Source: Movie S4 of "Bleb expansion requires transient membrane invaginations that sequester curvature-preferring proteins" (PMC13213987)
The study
The authors film cultured cells that form blebs (rounded outward bulges made where the plasma membrane detaches from the actin cortex) and ask how membrane shape and membrane-associated proteins are reorganised while a bleb forms.

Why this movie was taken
It is a high-speed recording to follow a curvature-binding protein together with the membrane. The cells are HT1080 (human) expressing GFP-FBP17, an F-BAR domain protein that binds curved membrane, and stained with CellMask, a plasma membrane dye. For bleb imaging, HT1080 cells were pretreated with 200 µM CK666 for at least 1 h. Spinning-disk confocal, 100x oil objective, 37 °C. Three panels, colours inferred from the frames because the caption does not give them: left, merge (overlap looks white); middle, GFP-FBP17 (green); right, CellMask (magenta). The printed clock runs from 0 to 19 s over 20 frames, so about 1 s per frame. Scale bar 2 µm.

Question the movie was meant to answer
Where and when is FBP17 seen relative to the plasma membrane during bleb expansion?

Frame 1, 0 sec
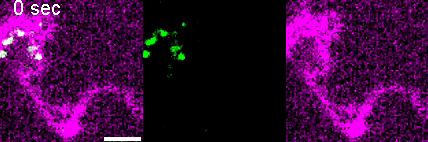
The cell surface here is a plasma membrane, marked by CellMask, tethered to a contractile actin cortex that is not labelled. In blebbing cells generally, myosin-driven pressure pushes the membrane outward wherever it detaches from the cortex, expansion takes seconds to tens of seconds, and a new cortex then pulls the bleb back. CK666 inhibits Arp2/3, so branched actin protrusion is suppressed, which favours blebs. FBP17 dimers are curved and assemble on membrane bent toward the cytoplasm, as in pits and tubules, where they can recruit N-WASP and dynamin. A bleb dome bends the opposite way, so the movie asks whether FBP17 stays, moves or disappears as the membrane expands.

At 0 s, FBP17 is concentrated in several submicron clusters along a broken arc about 2 µm across, within or bordering a thick, CellMask-rich region. It is nearly undetectable along the thinner membrane leading to the bright cleft and the neighbouring arch. The thick signal probably reflects folded or obliquely cut membrane, a possible store of surface area; FBP17 may mark invaginations there, though endocytic sites would look similar. The arch could be a bleb, but one frame cannot show whether anything is expanding, or firmly establish which side is cytoplasm.

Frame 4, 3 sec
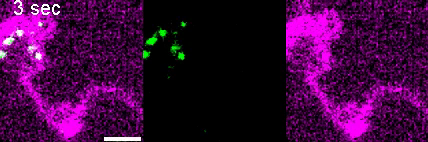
The surface is essentially at rest over these three seconds: no bleb clearly expands. The arch keeps its height, and small shifts in the CellMask outline, including along the border of the thick region and in the cleft, are about as large as the second-to-second flicker.

The FBP17 clusters hold their positions and relative spacing, with no new ones on the thin membrane or the arch. Freely diffusing membrane proteins would probably spread within seconds, so this persistence suggests lasting binding sites, such as inward-bent membrane or anchors in the cortex. It does not show that the same molecules stay: in a companion bleaching recording from the same study, an FBP17 patch at a bleb base regained most of its brightness within about 6 s. Three seconds is also too short to separate these clusters from endocytic pits, which in other cells last tens of seconds. The interval therefore serves as a baseline: FBP17 is already clustered before any visible expansion here.

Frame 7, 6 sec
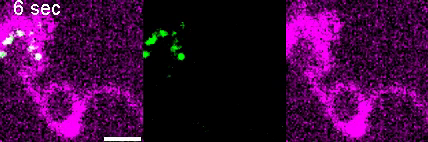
A new bleb is now inflating out of the cleft beside the arch. CellMask already filled the cleft; from 4 s its outer edge starts to rise and a dim lumen opens inside it. The roof advances about 1 µm over these three seconds, with the largest step in the last second. This outward growth makes the dark space above the likely exterior. The membrane already in the cleft could be a folded reserve, or the top of a small bulge that was waiting there.

Pressure is presumably pushing out membrane that has lost its cortical attachment. The roof is thin and dim, while the base and one flank stay bright, so membrane may be unfolding from the cleft. However, the bleb could also be bulging into the focal plane from above or below, which might explain its closed ring shape.

FBP17 shows no detectable enrichment on the roof or at the base, and its clusters in the thick region stay where they were. Initial expansion here therefore proceeds without visible FBP17 assembly, as expected for outward-curving membrane.

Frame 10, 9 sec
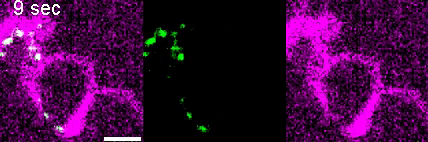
The bleb keeps inflating at roughly 0.5 µm/s, its roof advancing about 1.5 µm more as its lumen widens. Its floor also opens: the CellMask line along the old cell border breaks first just beside the cleft, at 8 s, and is nearly lost there by 9 s. This makes the lumen look continuous with the cell body, favouring a bleb whose neck lies in this plane over one merely bulging into focus. Folded surface membrane there has probably been pulled out into the expanding wall, though tilting out of the focal plane could also dim it.

FBP17 now builds up along that opening floor, from faint specks at 7–8 s to three distinct puncta by 9 s, on either side of the new gap rather than in it. The scaffolds may be assembling on residual inward folds or tubules as membrane is drawn out, or be held by the old cortex; drift into focus is possible. The roof stays free of detectable FBP17, and the older clusters hold position.

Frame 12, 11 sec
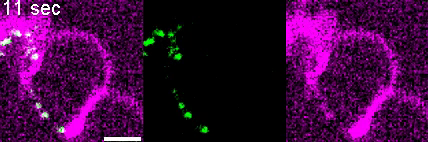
The bleb is still in fast expansion: its roof advances about another 1.2 µm in two seconds, at roughly the earlier speed or slightly faster, so no returning cortex is visibly restraining it yet. It also swells sideways against the neighbouring arch, and the bright flank between them lengthens, probably as two membranes pressed together. The arch keeps its height, so it is not yet visibly giving way.

The CellMask line along the opening base keeps breaking up toward the thick region, and FBP17 puncta brighten in its wake. The two nearest the cleft strengthen by 10 s; by 11 s a third has strengthened and a fainter one lies farther along. They stay near the old cell border while the roof moves away. Faint CellMask specks now coincide with some puncta, favouring small membrane folds or tubules left at the base over FBP17 held on cortex alone, though at this signal level the match is tentative. The roof remains without detectable FBP17.

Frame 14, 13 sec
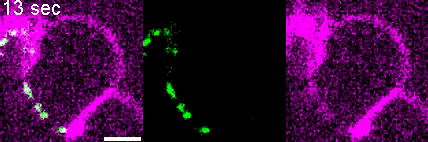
The bleb is still inflating. Its roof advances about 0.9 µm in two seconds, perhaps slightly slower than before, and its wall spreads over the neighbouring arch. Pressure still seems to outweigh any restraint from a new cortex, and the roof still carries no detectable FBP17.

The main change is at the base. FBP17 fills in nearer the thick region, first as a loose streak at 12 s and then as a compact, bright cluster by 13 s, just as a gap opens in the CellMask between this site and the thick region. Beneath the new cluster CellMask stays nearly constant while FBP17 rises steeply; between clusters it falls toward background. Drift into focus should raise both signals, so FBP17 is probably being recruited to membrane that was already there and is left behind as its surroundings clear. Small folds or tubules would explain this, though cortical tethering remains possible. The earlier base puncta barely move, marking the old cell border.

The growing bleb also pushes the edge of the thick region back by about 0.3 µm. The FBP17 group just inside that edge loses more than half its signal while the CellMask around it stays bright, so FBP17 is leaving or losing focus there without visible loss of membrane. The clusters farther away persist.

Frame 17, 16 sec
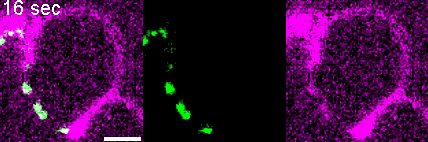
The bleb is running out of drive. Its roof advances only about 0.4 µm in three seconds, and the far side wall stops spreading, becoming dim, diffuse and slightly uneven. Pressure now seems nearly balanced, either by membrane tension as spare surface is used up or by a new cortex assembling under the wall; without an actin marker these cannot be separated. Tilting of the wall would also blur it.

FBP17 keeps accumulating at the base as expansion slows, so recruitment does not simply follow the speed of the roof. The two neighbouring puncta gain most and fill into one elongated patch, the compact cluster brightens a little, and by 15 s a weak spot strengthens toward the thick region, where faint FBP17 had flickered earlier. All stay on the old cell border. CellMask along this border is now clearly in pieces, bright under the FBP17 clusters and near background between them. The FBP17 increase comes without a matching CellMask increase, so the protein seems to load onto retained folds or tubules, though cortical anchoring could still hold them in place.

The roof remains without detectable FBP17. In the thick region, still being pushed back, the FBP17 group nearest the bleb nearly disappears although the membrane there stays bright.

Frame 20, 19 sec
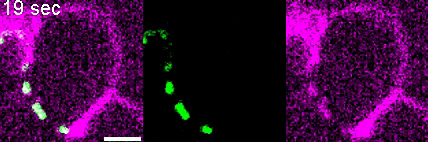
The bleb has reached a plateau: its roof and far wall shift no more than the blur of their outline, and no retraction begins before the recording ends. In other blebbing cells expansion stops after about 10–30 s and a cortex then reforms [PMC4632591], which fits the roughly 12 s of growth here, but whether membrane tension or a new cortex stops this bleb remains unresolved.

FBP17 at the base is now mostly holding rather than accumulating. The two large clusters stay bright and in place, and the punctum beside the cleft becomes rounder and slightly brighter. Only the small spot toward the thick region clearly strengthens, at the edge where the CellMask band now ends. CellMask patches persist beneath the large clusters, supporting small folds or tubules retained at the old cell border, although cortical anchoring remains possible.

The older arc in the thick region dims while the base clusters do not, arguing against general bleaching. It has also been displaced away from the bleb, so part of the loss is clusters leaving the field; the part still in view dims too, through disassembly or loss of focus. Across the movie, FBP17 gathers at the base during expansion and is never detected on the outward-curved roof, although weak binding there would be missed.

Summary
Blebs form when intracellular pressure pushes out plasma membrane that has lost its cortical attachment; spare surface must be supplied as the wall expands. Neither actin nor pressure was measured here.

From 0–3 s the surface was nearly still, and FBP17 sat in stable clusters within or beside a thick, CellMask-rich region. From 4 s a bleb opened out of the membrane-filled cleft beside an existing arch. Its roof rose at about 0.5–0.6 µm/s through 11 s, slowed by 13 s, and plateaued by 16–19 s, without visible retraction. Meanwhile the CellMask line along the old cell border broke up, consistent with membrane being drawn into the wall, and the bleb pushed the thick region back by about 0.5 µm.

FBP17 specks appeared along that border at 7–8 s, became distinct puncta by 9 s, and then brightened and partly merged while staying in place. From 12 s CellMask remained under the clusters and fell nearly to background between them, and it did not rise as FBP17 did, so FBP17 seems to load onto retained membrane. The older clusters weakened, partly by being pushed out of the field. FBP17 therefore marks the border left behind, probably on inward-bent membrane, rather than the expanding dome.

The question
FBP17 is seen at the bleb base, along the former cell border, and not detectably on the outward-curved roof. It becomes clear there a few seconds after expansion starts: essentially absent at 6 s, distinct at 9–11 s, brighter at 13 s as a new cluster forms, and still present at the plateau at 19 s. The older FBP17 clusters precede this bleb.

The movie answers where and when clearly for this one bleb and focal plane. Its FBP17 display is cut so low that no diffuse FBP17 shows in the lumen, so weak roof binding could be missed; a companion bleb (Movie S3), where FBP17 visibly fills the lumen, also shows bright FBP17 at the base and no bright rim on the roof. Why is answered only partly. The CellMask overlap supports local folds or tubules, and the study's electron microscopy, in another cell type, is described as showing tubular invaginations at bleb bases (Movie S2). Curvature, cortical anchoring and FBP17's role were not tested here.

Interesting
1. FBP17 clusters appear roughly in order from the cleft toward the thick region, as the CellMask line breaks up in the same order: beside the cleft at 8 s with puncta at 9 s, next to the thick region at 12 s with the compact cluster at 12–13 s. Attachment may unzip along the border, exposing or creating binding sites. Moderately sure of the order, less of the cause; test with faster volumetric imaging of actin, ezrin and FBP17.

2. The FBP17 group nearest the bleb fades between 11 and 15 s, just as the compact base cluster forms, while the membrane around the fading group stays bright. FBP17 may move through a shared pool: in a bleaching companion (Movie S9) a base patch regained most of its FBP17 within about 6 s. The displayed gain at the base exceeds the loss from the older clusters, so these alone probably do not supply it, although bright clusters are saturated. Focus loss remains possible. Low confidence; photoconvert the old clusters and track them in three dimensions.

3. The bright flank against the neighbouring arch shows no FBP17 along most of its length, although one punctum sits beside its lower end. Abundant membrane therefore seems insufficient for recruitment; pressed, nearly flat membranes may lack suitable curvature. This may not be general, since Movie S3 shows bright FBP17 bars between neighbouring bulges. Sure of the absence here, less of the explanation; compare wild-type with curvature-binding-deficient FBP17, using correlative electron microscopy to resolve folds.

